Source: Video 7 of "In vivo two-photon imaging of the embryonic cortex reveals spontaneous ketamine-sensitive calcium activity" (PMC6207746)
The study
The authors image the cortex of living mouse embryos still connected to the anaesthetised mother through the umbilical cord. They follow calcium signals and cell motility near the cortical surface and test how anaesthetics affect them.

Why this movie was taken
It is a close view of a few cells in an E14 embryo with the mother under isoflurane, without ketamine; a companion movie was taken after ketamine injection. Cells are loaded with the calcium dye Fluo-4AM, injected into the brain ventricle. Grey level is dye fluorescence: it shows the shape of loaded cells and gets brighter when calcium rises. Single panel, one focal plane. The methods give about 1.2 frames per second for imaging, but frames with strong motion were removed and the stacks filtered and registered, and many frames in this file are duplicates, so exact timing is unknown. No clock or scale bar; the legend gives the field as 126×126 µm. The mouse line is not stated for this movie.

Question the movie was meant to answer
Do the labelled cells change in shape, position or brightness during the recording, and if so how?

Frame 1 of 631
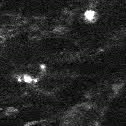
This is the outer cortex of a living E14 mouse embryo, still supplied through the umbilical cord. At this age the cortical surface is known from other work to hold Cajal-Retzius cells, tangentially migrating interneurons, radial glial endfeet, meningeal cells, vessels and amoeboid microglia. Motile cells there extend and retract processes by actin remodelling, with calcium entry and store release helping to control motor activity and adhesion. Fluo-4AM crosses membranes, is trapped when esterases cleave it, and brightens when it binds calcium. The recording asks how much of this activity persists under maternal isoflurane, as the reference for ketamine.

At the start, only a few cells stand out from faintly loaded tissue. One is compact and rounded, about 11 µm across, with no clear process. Another has a body of roughly 8 µm flanked by two bright lobes, spanning about 20 µm in all; these could be stubby processes, adjoining cells or engulfed material. A small bright spot with a faint tail beside it may be the tip of a process curving out of the focal plane. The irregular form suggests a migrating neuron or a microglial cell, but the dye cannot identify it. A single frame also cannot separate high calcium from heavy dye loading, or show movement.

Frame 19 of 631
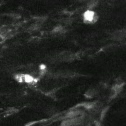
The cells hold their positions over this short stretch, with no clear calcium transient or process movement. Most of the newly visible anatomy comes from lower image noise after the first frame, not from dye uptake or growth.

The cleaner view shows that the irregular cell probably sends out a faint, curved process about 15 µm long, ending in the bright bulb that I earlier called an isolated spot with a tail. The bulb stays in place, so it is not advancing yet. The cell's other end is also a broader, dimmer lobe with dark gaps, perhaps vacuoles or folds of membrane. That would suit a microglial cell or macrophage carrying engulfed material, but a migrating neuron with a swollen leading tip remains possible.

The rounded cell has a saturated core set off-centre in a dimmer rim, about 14 µm across in all. The rim may be thin cytoplasm or a bleb, while the core could hold concentrated dye or high calcium; saturation hides small calcium changes there.

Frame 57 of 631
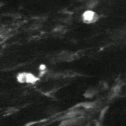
The irregular cell and its curved process become brighter and fuller, while the body turns more compact. Its dim lobe, on the side away from the process, fills with signal and its outer edge draws in by only 1 to 2 µm; the several dark gaps give way to one dark band or pocket. The stalk also grows brighter and the bulb slightly so, so this is more than the rear being pulled in by actomyosin. A slow calcium rise in this cell, more dye or cytoplasm in the imaged plane, or a small depth shift would all fit. The bulb stays put, so the cell has not clearly migrated.

The rounded cell begins to send out a process: its saturated core widens, its rim brightens, and a faint strand grows from the side that carries the rim. Faint fibres also come into view elsewhere, so a small shift in depth or less noise explains part of the change.

The remaining dark pocket could be a vacuole, a nucleus excluding dye or a gap between two touching cells. My earlier reading of several vacuoles or folds is therefore less secure.

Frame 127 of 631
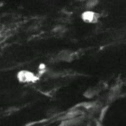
The rounded cell is now actively remodelling its edge, sending thin, faintly loaded membrane out from the side that carries its dim rim. The strand seen before opens into a looped veil, which reaches about 10 µm beyond the rim midway through the interval. A second veil then grows out below it to about 10 to 12 µm. The blurrier last image makes both look pale, but both are still extended, while the rim has become angular rather than smooth. The fibres nearby stay almost fixed, so a depth shift is a poorer explanation for this cell than I suggested earlier. Actin-driven ruffles or lamellipodia would fit, and such probing is known in microglia and macrophages, though these frames do not establish identity. The cell body stays put, so it is exploring rather than migrating.

The irregular cell changes less: its body becomes slightly deeper and rounder, while the bulb and stalk persist. Its dark pocket also persists, making a stable compartment such as a vacuole or nucleus more likely than a passing fold. Saturation still hides small calcium changes in both cells.

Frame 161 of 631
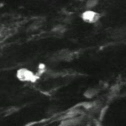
The irregular cell bends its body while its bulb stays put. The broad lobe farthest from the curved process swings gradually about 2 µm toward the side where the bulb lies, and a rounded shoulder becomes distinct near the base of the stalk, leaving a slight waist between them. Actomyosin tension redistributing cytoplasm could do this; the faint fibre beside the cell shifts by only about 0.5 to 1 µm in a similar direction, so local tissue strain contributes no more than part of it. With the bulb almost fixed, this is reshaping rather than migration. The dark pocket moves with the lobe, which supports a compartment inside it, such as a vacuole or nucleus, over a gap between touching cells.

The rounded cell draws its veils back: the lower one shortens from about 11 to 6 µm and the side one from about 10 to 7 µm, while its rim goes from angular to smoothly curved. Strong probing is easing. Neither bright cell shows a clear calcium transient, but the dim cell lying between them brightens by about 15% and partly fades again, perhaps a small calcium rise.

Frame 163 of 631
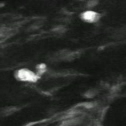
The cells show no secure biological change over these two frames; the tissue as a whole probably shifted sideways for a moment. The irregular cell gains a dim crescent about 3 µm wide along its broad lobe, and its bulb gains a paler twin on the same side. The rounded cell also gets a faint fringe on that side, and a small bright spot on a distant fibre broadens. Separate cells would hardly extend matching edges together this fast, so this looks like two tissue positions averaged into one image, perhaps from maternal breathing or an embryonic movement.

The same blending would explain why the bulb and stalk dim and the fibres lose definition, so I would not read this as a calcium fall. It also hides the rounded cell's core-rim border. A real jump across removed frames, with some cell reshaping, remains possible; if so, the new outlines should persist once the image sharpens.

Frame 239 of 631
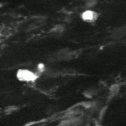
The irregular cell slowly brightens while its neighbours do not. Its dark pocket, about 3 to 4 µm wide, is still clear early on, then shrinks to faint mottling and is gone by the end, as the saturated part of the body roughly doubles in area. The rounded cell and the surrounding tissue keep nearly the same signal over the same frames, so a general focus shift or a change in illumination is unlikely. A slow calcium rise in this one cell would fit, as would cytoplasm thickening in the imaged plane, and saturation hides the true size of the rise. The pocket may therefore be masked, or may have closed or moved out of focus, rather than having been lost.

The same cell smooths the notch and small corner at the stalk's base into one taper, which fits cortical actin remodelling. Faint loops beneath the body may be ruffles, though they overlap the fibre. The bulb stays anchored, so there is no clear migration.

The rounded cell keeps withdrawing: its side veil shortens to about 5 µm and its lower veil condenses into a small foot about 4 to 5 µm long. Its core-rim border is sharp again, and the paired outlines did not persist, supporting a brief tissue shift.

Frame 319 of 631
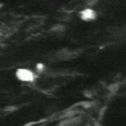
The irregular cell's brightness peaks and then falls back, completing a slow, reversible rise. Around frames 250 to 290 its whole body is saturated and its outline is fullest; by the end its total signal has dropped back to about where it stood before the rise. The rounded cell and tissue do not show a matching rise. A slow calcium elevation in this cell is the most direct reading of a calcium dye, but the body also swells and thins in the plane, so a change in thickness remains possible.

As it dims, the cell draws cytoplasm back from the base of its stalk. The broad taper becomes blunt and narrows to a thin spike, and the body shortens from about 20 to 18 µm, while the bulb stays anchored. A small knob of about 1 to 2 µm forms at the opposite pole, then is hard to see at the end. Local actomyosin contraction with small actin-driven protrusions would fit; this is reshaping without migration.

The rounded cell reorganises too: a notch and small points form on its formerly smooth side, its lower foot is withdrawn, and its saturated core becomes more central. Cell rotation could contribute. The last image blends two tissue positions, so the paler bulb and stalk do not show a calcium fall there.

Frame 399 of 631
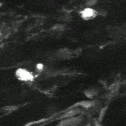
A dim branched process beside the irregular cell lights up briefly, the clearest calcium event so far. Its signal rises over about 12 frames to a peak near frame 357, roughly half as bright again near its branch point, then decays by about frame 380. The rise spreads along some 25 µm, reaching back toward the irregular cell and out into fine branches, while the tissue around it, including the cell just below, stays steady. It keeps its form, so a brief calcium rise in this cell is much likelier than a depth shift. Whether it is a neuron or glia cannot be told.

The irregular cell, no longer fully saturated, slims on the side that faces the bulb, its convex shoulder flattening into a slight hollow. The knob of about 2 µm on its far side reappears, persists through the neighbour's event, then is drawn back in, so it was probably a short-lived bleb or actin-driven protrusion. The spike at the stalk's base separates into a small bead on a fainter stalk. Bulb and bead stay anchored.

The rounded cell keeps a short point on one side, and on the other thin strands give way to a faint veil reaching about 8 to 10 µm. This is renewed probing from a stationary body, with no clear calcium transient.

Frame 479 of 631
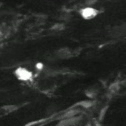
The irregular cell pulls its thick cytoplasm back from the stalk while the thin, lacy structure beneath it becomes somewhat more distinct. The saturated body shortens by about 2 µm in gradual steps, leaving a dim, ragged link to the stalk's bead. The faint loops below it, already present for much of the recording, strengthen by roughly a third into a mesh about 14 µm wide and 7 µm deep. A small point also forms on the opposite pole. Actomyosin contraction of the body alongside actin-driven ruffles or fine protrusions would fit, but the mesh overlaps the end of the dim branched process, so part of it may belong to that neighbour. The bulb stays bright and anchored, so the cell still has not migrated.

The rounded cell fills in its dim lower rim, leaving a small dark spot, and its broad veil narrows and shortens to a strand of about 6 µm, giving a more spindle-like outline. Cytoplasm flowing into the rim, cell rotation or a slight depth change could do this; a calcium rise is possible, but saturation prevents a firm reading.

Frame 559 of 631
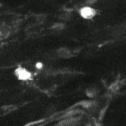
The irregular cell keeps its lacy mesh while rearranging it. The thin structure beneath the body breaks into brighter specks and short strands in the sharper images and looks smoother in the blurred ones, but its overall signal and extent barely change. Ruffles or fine protrusions that turn over locally would fit better than wholesale retraction, and some of the strands may belong to the branched process that meets the cell there. The branched foot at the body's base simplifies into one pointed spur, as actin-based extensions might when some collapse and others persist. Toward the end a knob of about 2 to 3 µm rises toward the neighbouring fibre, near the pole of the earlier ones, perhaps a new bleb or protrusion. The stalk fades slightly but its bead and bulb stay anchored, so the cell still has not migrated.

The rounded cell loses its spindle outline, becoming rounder as its side strand breaks into short, faint specks. From about frame 523 it also sends a fine spike 3 to 4 µm out of its lower edge, so probing is moving to a new side. Its body shifts about 1 µm relative to the bulb, which is too little to call migration. Neither bright cell shows a clear calcium transient.

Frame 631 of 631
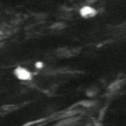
The rounded cell resumes probing while its body stays put. The faint specks on its side become a thin strand reaching about 8 to 10 µm, ending in a small bright tip. The spike on its lower edge widens into a veil about 6 to 7 µm deep, which curls into a closed-looking loop around a dark space, then shrinks and is lost by the end. A dark notch marks the same edge afterwards. Actin-driven protrusion would explain the strand; the loop could be a ruffle folding back, perhaps taking up fluid as macrophages do, or a bleb being withdrawn. The dim cells nearby keep their form, arguing against a large depth shift.

The irregular cell draws its knob down to a blunt point, with the mesh still beneath it, which suits another brief bleb or protrusion. Bulb and stalk stay anchored. The last image is blurred, so its smoother outlines and paler bulb do not show retraction or a calcium fall.

Over the whole recording under isoflurane, both bright cells keep remodelling their edges without clear migration. The irregular cell brightened slowly and reversibly, and a dim branched neighbour showed one brief calcium-like transient; the rounded cell showed neither, though saturation could hide one. Dye alone identifies none of them.

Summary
In the outer cortex of a living E14 embryo, under maternal isoflurane, two strongly dye-loaded cells keep reshaping while staying roughly in place. Edge changes like these usually come from actin-driven protrusion and actomyosin contraction.

The rounded cell probes in repeated bouts. It extends a side veil of about 10 µm and a lower veil of 10–12 µm by 127, draws both in to about 5 µm by 239, extends a side veil again by 399, withdraws it by 559, then puts out a side strand and a lower veil that curls into a loop before 631.

The irregular cell brightens slowly from about frame 220, peaks around 250–290 and returns by about 325. It then draws back from its stalk, which thins mainly between about 220 and 380. Small knobs come and go at the opposite pole. A lacy mesh beneath it is present for most of the movie, strengthens modestly by 479 and persists to the end. The bulb stays bright throughout.

A dim branched process beside it brightens briefly near frame 357. Frame 163, and a few later ones, blend two tissue positions. Exact timing is unknown.

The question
Shape is answered clearly: both cells change outline repeatedly (127, 239, 399, 479, 559, 631). The contrast with frame 1 is weak evidence because that image is noisy.

Position is partly answered. Neither cell clearly migrates; the rounded cell moves about 4–5 µm between 127 and 631, but nearby dim cells and fibres move about 3 µm in a similar direction. A small independent displacement of 1–2 µm remains possible.

Brightness is partly answered. The branched process shows one short rise, about half as bright again at its peak near its branch point, with steady surroundings, which is probably a calcium transient. The irregular cell's slower rise is specific to that cell and reversible, but saturation and changing thickness keep calcium from being certain. The rounded cell shows no clear transient, though its saturated core could hide one. This movie alone cannot show an anaesthetic effect.

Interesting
The irregular cell brightens before its body draws back from the stalk (220–330). Calcium can activate actomyosin, so a link is possible, but one episode shows only order. A genetically encoded or ratiometric sensor at lower gain, with myosin inhibition, would test it.

The branched neighbour's transient (about 345–380) happens in a process reaching the irregular cell's mesh. Confidence in the brightening is high, in any signalling between the two low. Dual-colour labelling would show whether they touch. Spontaneous calcium transients in microglia are known to be rarer than in neurons or astrocytes, and commoner in processes than in cell bodies (PMC10791787).

The rounded cell's lower veil curls into a loop and leaves a dark notch (569–631). It may be fluid uptake or a withdrawn bleb; a fluid-phase tracer with z-stacks would decide.

Both motile cells are far brighter than their neighbours. Fluo-4 AM is reported to load glial cells preferentially in brain slices (PMC11727817), so microglia or macrophages are plausible, as are stressed cells with high calcium. Cx3cr1 and interneuron reporters and a death marker would discriminate.

